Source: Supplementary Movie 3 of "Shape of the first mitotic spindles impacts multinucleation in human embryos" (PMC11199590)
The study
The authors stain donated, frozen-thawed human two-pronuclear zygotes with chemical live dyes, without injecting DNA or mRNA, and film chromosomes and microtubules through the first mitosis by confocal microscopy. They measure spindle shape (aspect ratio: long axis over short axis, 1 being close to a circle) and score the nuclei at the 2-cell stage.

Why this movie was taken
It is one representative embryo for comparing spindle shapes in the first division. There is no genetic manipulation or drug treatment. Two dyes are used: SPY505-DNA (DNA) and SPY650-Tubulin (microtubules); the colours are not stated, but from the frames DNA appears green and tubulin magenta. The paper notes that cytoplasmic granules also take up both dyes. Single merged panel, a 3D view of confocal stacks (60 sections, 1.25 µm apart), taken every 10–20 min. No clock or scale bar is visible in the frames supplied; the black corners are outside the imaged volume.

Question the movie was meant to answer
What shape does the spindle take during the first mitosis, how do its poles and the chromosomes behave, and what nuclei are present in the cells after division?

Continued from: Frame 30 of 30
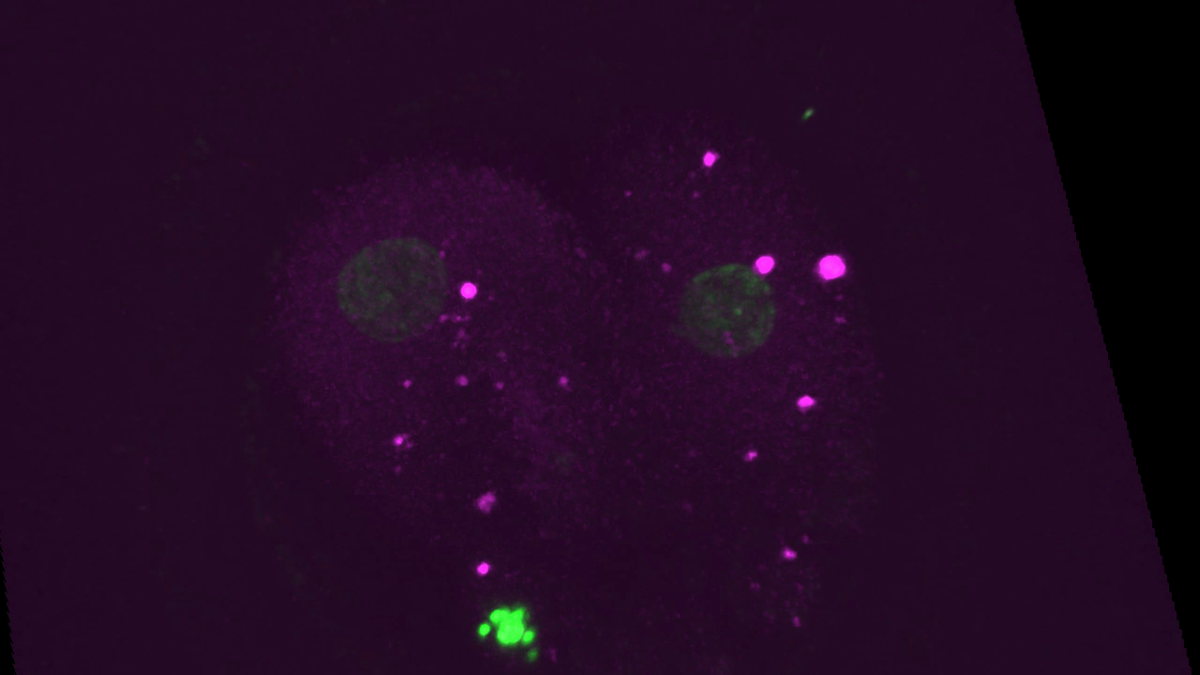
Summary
A zygote's first mitosis must gather maternal and paternal chromosomes on one spindle and divide them equally. Microtubules capture and align the chromosomes, sister cohesion is cut, and envelopes rebuild as the cell cleaves. The visible frames cover roughly 4.7–9.3 h at 10–20 min per frame. In frame 2 this embryo was in prometaphase, with condensed chromosomes on a weak bipolar spindle. A plate was close to complete by frame 4, then held until the sisters separated abruptly at frame 12, about 100–200 min after frame 2. The hold probably reflects checkpoint control and the release APC/C activation, neither of which the dyes report. Tubulin signal then spread from the spindle into the cytoplasm, probably as asters, and a furrow began by frame 14. Two rounded nuclei had formed by frame 15, and the midzone patch was gone by frame 17. Over the last 140–280 min the nuclei expanded, probably by import and chromatin decondensation, then reached a plateau in continuing interphase.

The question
The movie answers partly. Spindle shape is clear: an elongated spindle with one broad pole (frames 2–4) became a tapered diamond by frame 5, about 1.7 times as long as wide in projection through most of metaphase. This agrees with the authors' value of 1.67. It broadened to about 1.4 just before anaphase (frame 11), possibly in part through the turning view. Both poles appear reasonably focused at metaphase, and no extra pole is visible. Chromosomes aligned in one plate (frames 4–11) and parted into two similar groups without an obvious laggard (frame 12), although 10–20 min sampling could miss one. Each cell has one main nucleus (frames 15–30). Micronuclei are not excluded: DNA-dye wisps flank one nucleus, a compact DNA dot touched the edge of the other in frames 17–19, and a small DNA mass was lost from view. Chromosome number cannot be judged.

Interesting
First, the metaphase plate extends beyond the main microtubule mass, by about a quarter of its width at frame 4 and less than a tenth by frame 11, yet no outer chromosome visibly lagged. The outer chromosomes may be drawn in, or the spindle may widen to reach them; long arms may also overhang while their kinetochores sit inside. I am fairly sure of the overhang but unsure of its cause; kinetochore staining and super-resolution imaging of fixed zygotes would test it.

Second, a short, straight tubulin rod sat at one pole as the spindle faded (frames 12–14), and a similar streak crossed that pole in frames 2–3. Another embryo in the same study shows a long tail-like filament attached to a spindle pole, so a sperm-tail remnant is possible, as is a stable microtubule bundle. I am confident of the rod but not of its identity; staining for centriole and axoneme markers would tell.

Third, a peripheral DNA mass came into view at frame 14, and a small body that may be the same one dimmed and was lost after frame 22, while the intense clump stayed condensed. If both are polar bodies, their chromatin behaves differently; the lost mass could instead lie within a blastomere. Confidence is moderate that it changed, low on identity; membrane and lamin staining plus genotyping would tell.

